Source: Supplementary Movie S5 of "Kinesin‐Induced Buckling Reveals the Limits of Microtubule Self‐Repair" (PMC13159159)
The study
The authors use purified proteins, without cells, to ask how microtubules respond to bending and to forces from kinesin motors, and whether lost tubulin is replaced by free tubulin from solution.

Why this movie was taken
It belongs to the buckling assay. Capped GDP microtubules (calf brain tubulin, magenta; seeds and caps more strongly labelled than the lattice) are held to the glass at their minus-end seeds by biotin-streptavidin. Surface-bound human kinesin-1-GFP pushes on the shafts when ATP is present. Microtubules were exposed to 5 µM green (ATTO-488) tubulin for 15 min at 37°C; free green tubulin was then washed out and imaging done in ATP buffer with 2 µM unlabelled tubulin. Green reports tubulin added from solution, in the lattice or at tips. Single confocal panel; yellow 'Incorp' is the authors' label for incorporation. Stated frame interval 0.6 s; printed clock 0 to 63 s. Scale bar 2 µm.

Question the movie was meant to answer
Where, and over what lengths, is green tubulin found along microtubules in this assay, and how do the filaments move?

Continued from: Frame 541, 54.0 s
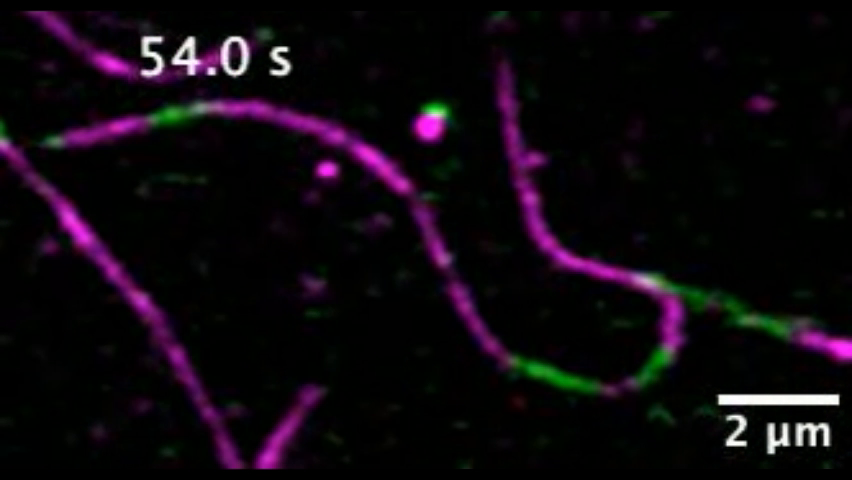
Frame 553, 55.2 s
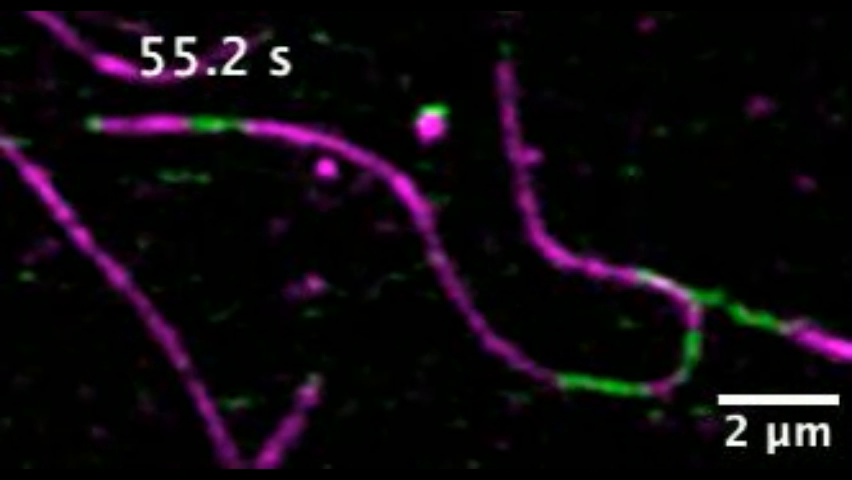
Kinesin keeps driving the held shaft into its hairpin at a steady 0.6 to 0.65 µm/s. All three ATTO-488 stretches and the free trailing end advance together by about 0.7 to 0.8 µm, while the trailing lattice straightens as motors draw it forward. The short labelled tip stays at the end, about 1.7 µm of older tubulin behind the rear stretch. This supports a true plus end with a little growth rather than a tilt out of focus.

The return arm's tight corner shifts about 0.4 µm outward along the stalled right-hand microtubule. A motor holding the arm at one point is therefore less likely; the crossing filament may act as a fence that the arm slides against. Contour from leading stretch to kink stays nearly constant, so the attachment still holds.

The hairpin becomes squarer. Its two corners fall in older lattice, one in the roughly 0.5 µm between the leading stretches, while both stretches lie fairly straight. This shows where bending is now, not where damage and repair began.

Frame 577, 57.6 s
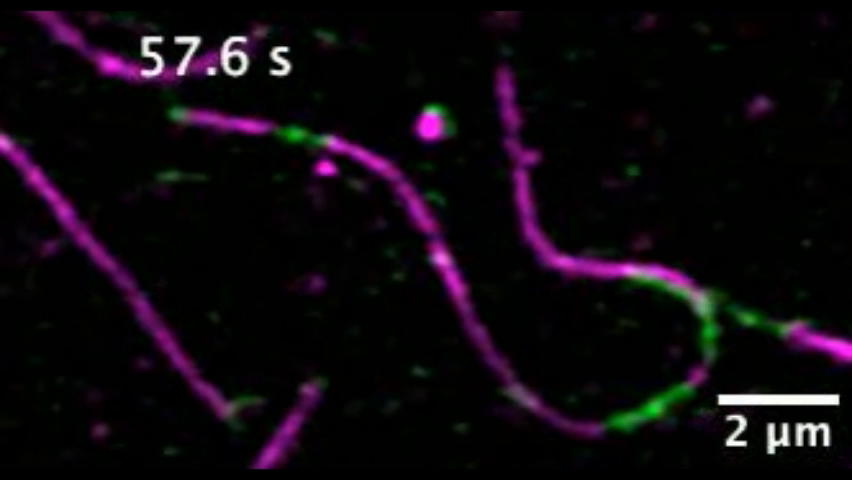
Kinesin keeps driving the held shaft forward, and the added length turns the square hairpin into a broad, rounded lobe. The free labelled tip and rear ATTO-488 stretch advance about 1.4 to 1.5 µm at 0.6 µm/s, the longer leading stretch about 1 µm, and the shortest only about 0.3 µm. Spacing along the contour stays nearly constant and the kink holds, so the lobe swings outward by about 0.7 µm rather than the lattice stretching. The longer stretch tilts but stays nearly straight and joined at both borders, while the turn moves into older lattice behind it.

The return arm's corner softens as it shifts outward, leaving the right-hand microtubule's labelled tip just inside it. That tip stays put, consistent with a crossing filament guiding the arm.

The lower-left microtubule's trailing end emerges by 57.0 s with faint ATTO-488 signal, then moves about 0.6 µm in one scan, while the neighbouring arm stays put. They are therefore probably separate filaments; fresh breakage would not explain a labelled end.

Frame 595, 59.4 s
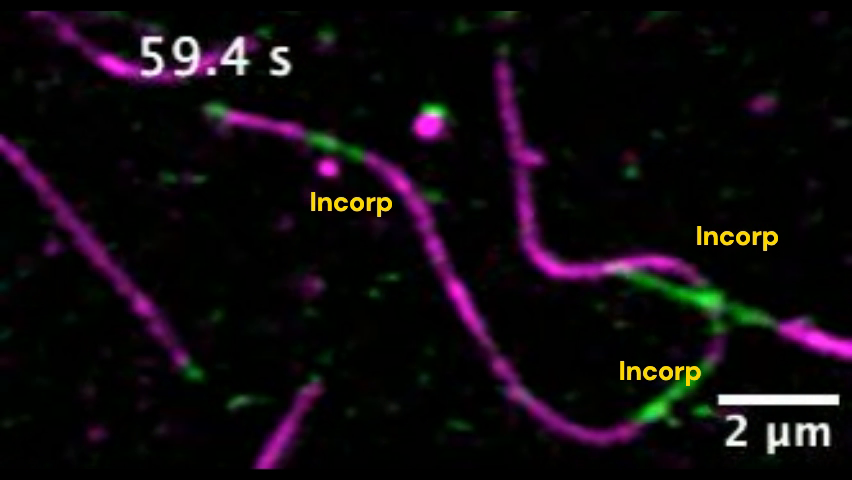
Kinesin still feeds the shaft into its hairpin, but more slowly, and the return arm now takes up the added length. The free labelled tip and rear ATTO-488 stretch advance about 0.6 µm, near 0.35 µm/s; the kink holds with about 4.5 to 5 µm of contour ahead of the leading stretch. Compression probably makes the arm bow out by 0.2 to 0.3 µm, lifting it off the right-hand microtubule. That microtubule stays straight and still, so its nearly 3 µm labelled segment is clearly separate from the arm.

The shortest stretch moves into the crossing, where the two labels overlap, so the authors' upper "Incorp" mark cannot be measured reliably here. The longer stretch stays fairly straight, with turns in older lattice on either side.

The lower-left microtubule slides about 0.9 µm at 0.5 µm/s, carrying a distinct ATTO-488 trailing tip. Some signal remains behind on the glass, so only part of the earlier end signal belonged to it. Its travelling tip fits modest plus-end growth.

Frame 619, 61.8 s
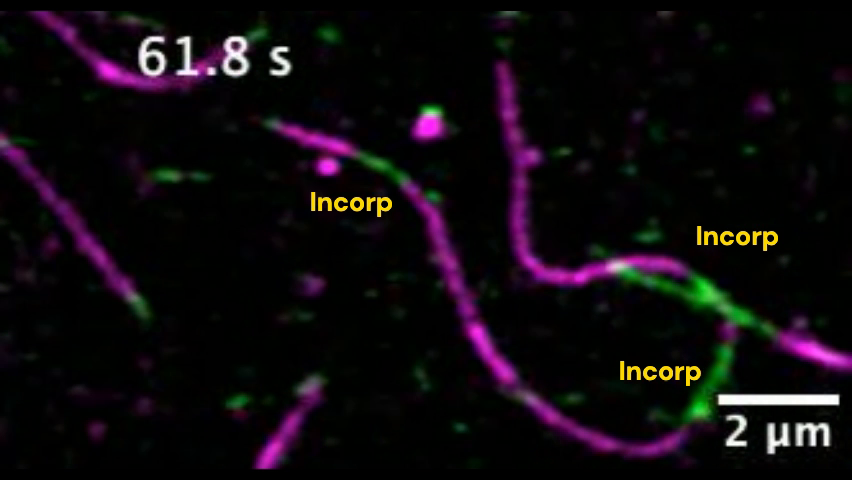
Kinesin keeps driving the shaft at about 0.4 µm/s, and this carries the shortest ATTO-488 stretch through the crossing. From 60.0 s it forms a separate branch joining the return arm's older lattice to the crossing, so the upper "Incorp" mark, which I could not measure at 59.4 s, now fits roughly 0.7 to 0.9 µm of new wall. About 0.4 µm of older tubulin still separates it from the longer stretch. Its leading border again lies about 4.5 µm from the kink, which still holds.

The free trailing end advances about 1 µm. The lobe's base shifts outward by about 0.6 µm while the return arm changes little, so the base now takes up most of the added length. The longer stretch swings steeper yet stays nearly straight, whereas the rear one enters the shoulder and curves gently. Incorporated wall therefore bends along with older lattice.

The lower-left microtubule slides about 1.3 µm at 0.55 µm/s with its labelled tip still trailing, further supporting plus-end growth there.

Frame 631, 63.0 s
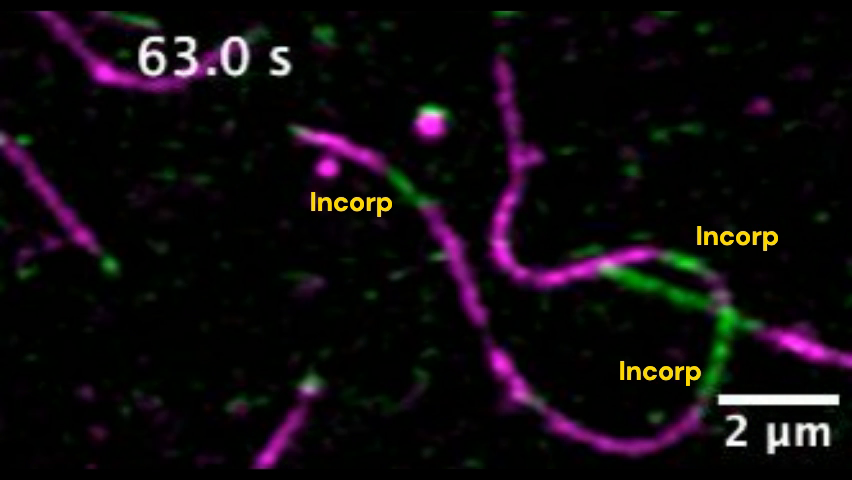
Kinesin keeps feeding the shaft forward at about 0.4 to 0.5 µm/s, and compression now bends the return arm against its attachment. All three ATTO-488 stretches advance roughly 0.4 to 0.6 µm. The lobe's base barely shifts, while lattice next to the kink bulges outward by about 0.3 µm; contour from the leading stretch to the kink stays near 4.5 µm, so the kink still holds.

The shortest stretch, about 0.9 µm, clears the crossing, with faint older tubulin turning sharply behind it. Original lattice dims over about 0.3 µm in the trailing arm at 63.0 s; without separated ends, uneven focus is as likely as damage.

The lower-left microtubule slides about 0.9 µm, labelled tip trailing.

The movie therefore supports micrometre-scale incorporation within a moving, load-bearing wall, separate from tip growth. Because incorporation preceded filming, it cannot show when bending or motors caused the loss, and occasional end-joining remains possible.

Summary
Surface-bound kinesin-1 pushes microtubules minus-end first; where a shaft is held, the motion becomes bending. The background places attachment at biotinylated seeds; here a kink or the lattice beside it stays fixed, but the seed itself is not identified. One long shaft dominates: its visible labelled tip lies about 17.4 µm from the kink, and its rear is the lower-left filament of 0–6 s and, probably, of 10–41 s. At 2–4 s its front lifted out of focus, and by 9.6 s it lay back on the surface, unbroken. Motors fed it into a buckle (10–17 s), nearly stalled (17–38 s), then drove a burst near 0.8 µm/s around 40 s. The buckle relaxed abruptly at 28.8 s and opened by 37.2 s. The rear stretch re-entered from 43.8 s and the trailing tip by 54 s. Against the fixed point the shaft grew into a hairpin, then a broad lobe by 57.6 s, its return arm apparently guided by a crossing microtubule. The stretches moved with older lattice throughout, without clear fracture.

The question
The movie answers partly. Where: ATTO-488 tubulin lies within the shaft, flanked by original lattice, and separately at tips. The same three stretches, about 0.7–0.9, 1.5 and 0.9 µm long, begin about 4.7, 6.1 and 15 µm from the kink both at the start and at 54–62 s. All "Incorp" marks therefore probably fall on one microtubule and should not be counted as several. Other work also finds micrometre-scale repair sites after kinesin motility (PMC7611741). Tip signal ranges from a short cap to nearly 3 µm. How they move: filaments slide at up to about 0.8 µm/s, labelled tip trailing on the held shaft but leading on two others, while the held shaft buckles intermittently. Incorporation preceded filming, so its cause and timing are not shown. End-joining remains possible, and a few incorporated dimers would escape detection.

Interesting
1. The right-hand microtubule leads with nearly 3 µm of ATTO-488 tubulin (45.0, 54.0 s). If kinesin drives it, this is minus-end growth, or a fragment joined there. The authors' gliding movie labels tip growth at both ends, but the leading one is much shorter. Moderately sure of direction, unsure of origin. Test with polarity-marked microtubules and film growth while ATTO-488 tubulin is present.

2. Transport alternates between near-stalls (about 0.05 µm/s) and bursts, with sudden relaxation at 28.8 s and the burst following the bend's opening at 37.2 s. Front and rear of the shaft slow and speed up together. Elastic load may build until motors near the pin detach, as simulations of pinned filaments suggest (PMC12056559). Fairly sure of the pattern, unsure of the mechanism. Vary kinesin density and ATP, and track curvature with speed.

3. Sharp corners often fall in older lattice while the longer new stretch stays straighter (55.2, 57.6 s). The shorter new stretch, however, bends about as much as the older lattice ahead of it at 13–28 s. Position in the buckle may decide curvature more than wall age. Low confidence from one shaft. Measure thermal bending of both regions without motors, and compare many shafts.

